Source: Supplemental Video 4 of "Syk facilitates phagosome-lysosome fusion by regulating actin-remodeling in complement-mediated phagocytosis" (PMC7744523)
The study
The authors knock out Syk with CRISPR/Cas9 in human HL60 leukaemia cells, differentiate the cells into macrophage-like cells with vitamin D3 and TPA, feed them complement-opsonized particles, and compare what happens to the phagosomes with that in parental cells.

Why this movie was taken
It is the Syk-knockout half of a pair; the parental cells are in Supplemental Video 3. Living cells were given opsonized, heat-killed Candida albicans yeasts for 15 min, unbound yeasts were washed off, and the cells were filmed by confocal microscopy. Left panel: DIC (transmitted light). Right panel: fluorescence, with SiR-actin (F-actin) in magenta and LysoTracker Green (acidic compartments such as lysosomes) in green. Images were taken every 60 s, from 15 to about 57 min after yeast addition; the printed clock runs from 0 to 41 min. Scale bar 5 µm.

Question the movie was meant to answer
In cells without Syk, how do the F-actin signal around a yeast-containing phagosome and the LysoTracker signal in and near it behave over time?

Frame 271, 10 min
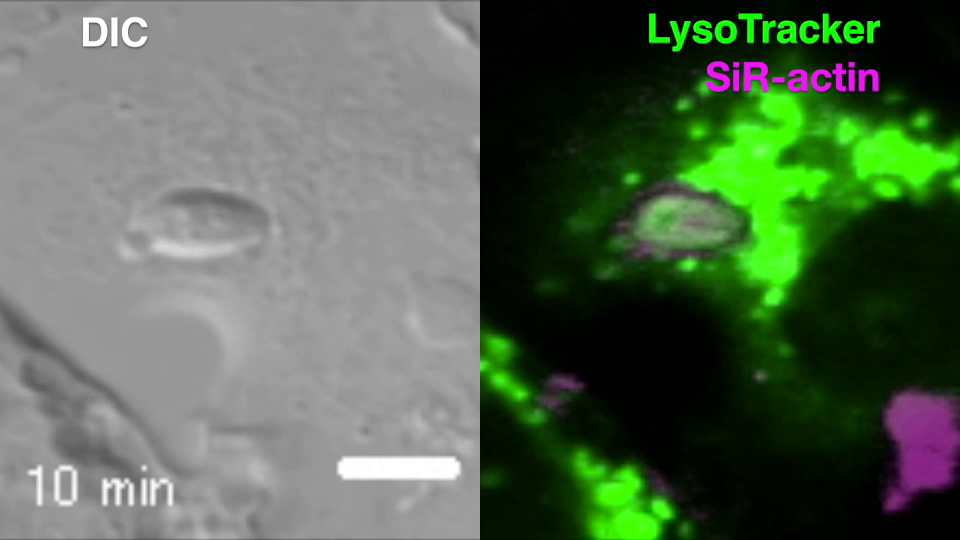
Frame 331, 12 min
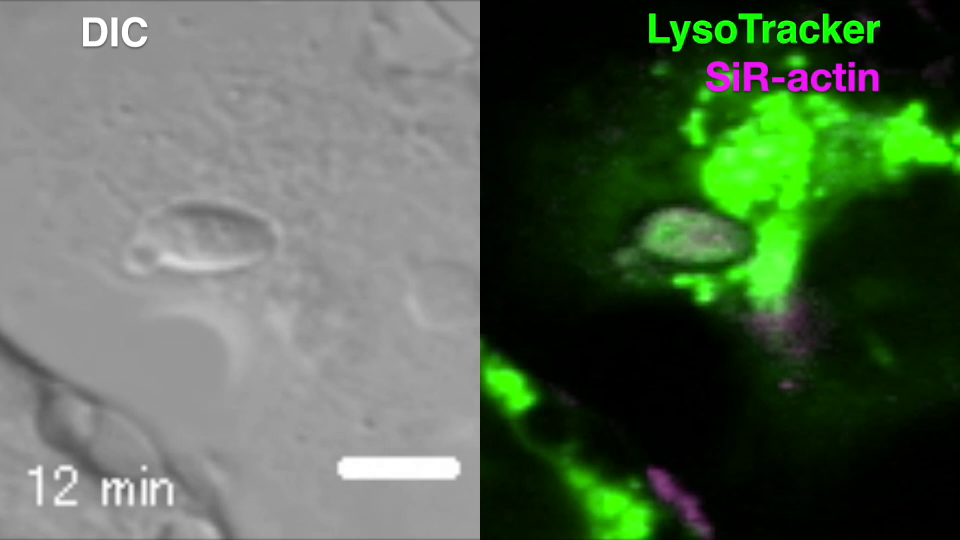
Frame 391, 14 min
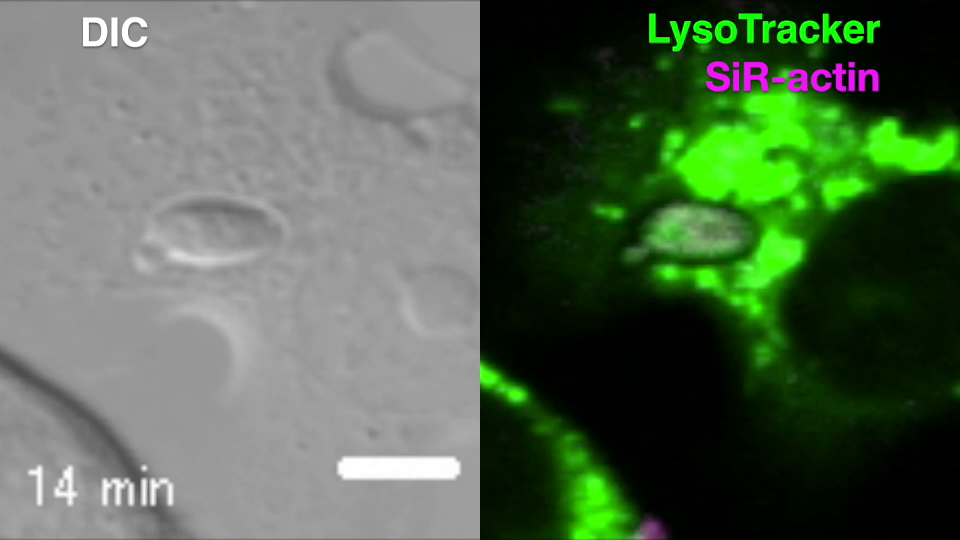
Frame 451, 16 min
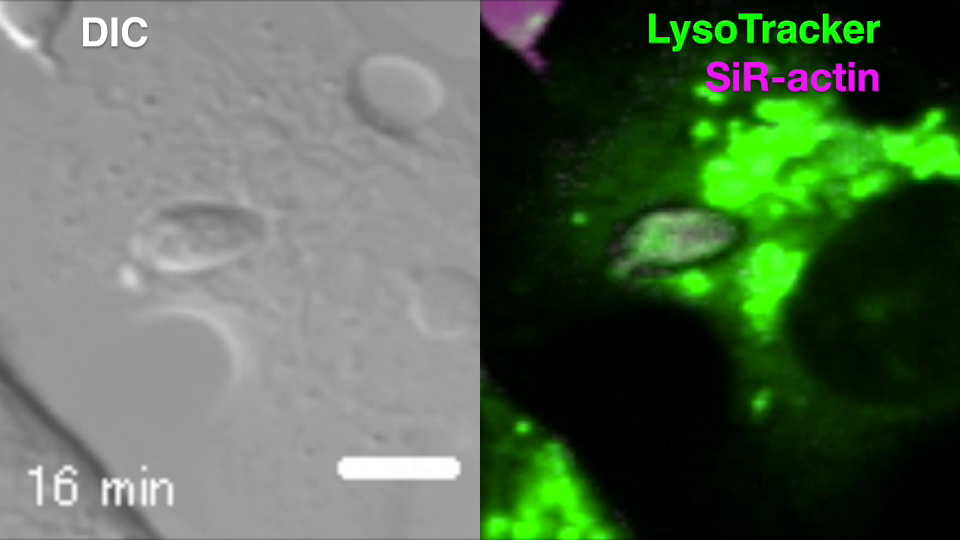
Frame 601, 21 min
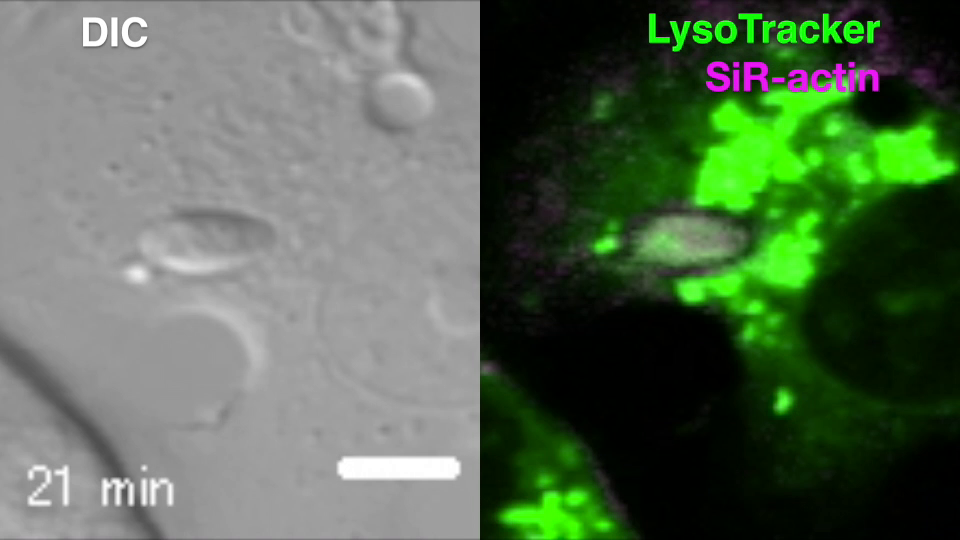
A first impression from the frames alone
F-actin coat is lost, then rebuilt for about 20 min around a phagosome that never strongly acidifies. Seen: the SiR coat thins by 10 min and is nearly gone at 12-16 min. It returns as a faint outline from about 18 min, is clear by 24-28 min and persists to 41 min. LysoTracker inside the yeast never approaches lysosome brightness, even in the bare interval. Known: transient phagosomal actin 'flashing' has been reported and proposed to hinder lysosome fusion. Here recoating follows a bare interval in which acidification had already failed. Inference: actin clearance may be insufficient without Syk, and recoating may be a consequence of stalled maturation rather than its cause. The second coat lasts much longer than a brief flash.

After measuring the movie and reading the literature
Actin shell returns around a never-acidified phagosome
In the one Syk-lacking cell filmed, the actin shell around a swallowed yeast disappeared for about four to five minutes and then grew back and stayed, while the compartment never became as acidic as the one measured in a normal cell; the paper itself reports the shell's return.

What could not be tested comes first: there is one knockout phagosome in a single plane, no z-stack, no marker for sealing, no Syk rescue. Nothing here tests cause.

A macrophage that swallows a yeast wraps it in an actin shell, strips the shell away, then fuses the compartment with acidic lysosomes. The question was whether, without Syk, the shell leaves and then returns around a compartment that never turns acidic.

In the one phagosome filmed, it does. Over 40 images, actin just outside the yeast is strong at 2-5 min, half gone by 6 min, undetectable from about 11.5 to 15 min, faintly back by 17-18 min, and near its original strength from about 26 min to the end. LysoTracker inside stays flat, including while bare. The same measurement on one parental phagosome finds what it should: the upper rim is lost for good and green rises from 153 to saturation between 10.5 and 18 min.

Some measurements pull the other way. Actin signal elsewhere in the cell brightens from about 18 min, signal inside the yeast dips with the rim, and the rim is low in the very first image. Drift may therefore help the first faint return. The main regrowth, from 19 to 29 min, happens over a steady background. Late on, the lower-left rim joins the cell edge.

This is the paper's own result. Its abstract and Results state that actin disappears and is rebuilt only without Syk, citing this video, and Fig. 5c plots it for ten phagosomes per line. A long-lasting coat is not new either: actin cages of tens of minutes are described on fungal and bead phagosomes.

One detail is not in the paper. The parental phagosome began to acidify with about a third of its peak upper rim left; the knockout one had less than that for about 12 min and did not. That fits the first reader's idea that clearing actin may not suffice without Syk. The paper's counts weaken it: of knockout phagosomes without actin at 2 h, roughly 70% are LysoTracker-positive (Fig. 5b). A short bare window is the simpler reading. That recoating is a consequence rather than a cause remains untested; a drug that holds actin in place blocks acidification in Syk-containing cells, but it prevents the first clearing and so does not test the second coat. The authors' ten tracked phagosomes could settle the order if LysoTracker were plotted beside the actin stage.

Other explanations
The last three may coexist with the main explanation, so these do not sum to 100%.
1) Focus drift or a display change makes the rim come and go: 10% as the full explanation. For: SiR elsewhere rises together at 17-20 min, SiR inside the yeast dips with the rim, low rim at 0 min. Against: yeast stays in view, DIC measure steady, and the main regrowth occurs over a steady background patch.
2) The late rim is cell cortex or a neighbour's edge: 5% as the full explanation. True in part at lower left from 29 min; the return starts earlier and covers the top.
3) A generic long actin flash unrelated to Syk: 10%. Tens-of-minutes flashes are published; none of 10 parental traces in Fig. 5c returns.
4) Phagosome unsealed or incompletely internalised early on: 15%. Untested; no outside-only label.
5) Maturation already blocked for another reason, recoating follows: 20%. Fits the order of events; against it, most actin-free knockout phagosomes at 2 h are LysoTracker-positive.
6) Bare interval simply too short for fusion: 40%. Only 4-5 min fully bare; against it, the parental phagosome began to acidify before it was fully bare.

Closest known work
Nearest: PMC7744523 (source, opened): same cells, same video, same fall and return and same lack of LysoTracker. Left over: only the alignment of the two signals in one phagosome.
PMC2920849 (opened, passages): repeated actin cages on Cryptococcus phagosomes, mean flash 285 s, plus longer flashes of tens of minutes on cryptococcal and bead phagosomes; different cargo, no Syk loss. This removes 'lasts much longer than a brief flash' as new.
PMC7946854 (review, opened, passages): actin flashes recur in waves and are proposed to block fusion; actin may also promote late fusion; no Syk result in the passages read.
PMC5964189 (opened, passages): Syk inhibition and control of Candida glabrata, with earlier work on arrest at an early phagosome stage; no phagosomal actin time course in the passages read.
PMC3445913 (abstract only, not opened): Leishmania periphagosomal F-actin with blocked maturation.

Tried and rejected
First run failed on a coding error; a second stopped on a wrong clock list. The first parental mask was cut off by its crop box (picture); those parental rim numbers (which never fell below about 39) were discarded and re-measured with a fitted ellipse on the upper side only, away from cortex, so the parental lower rim is not measured. Repeated or spliced images: none found. Partial acidification in the knockout: rejected, because green inside (about 160) is close to the parental pre-acid level (about 143-156) and flat. Searches for a Syk-specific actin return outside the source found none. First version of this report gave the novel case 0.2; lowered after setting it against the counts in Fig. 5b.

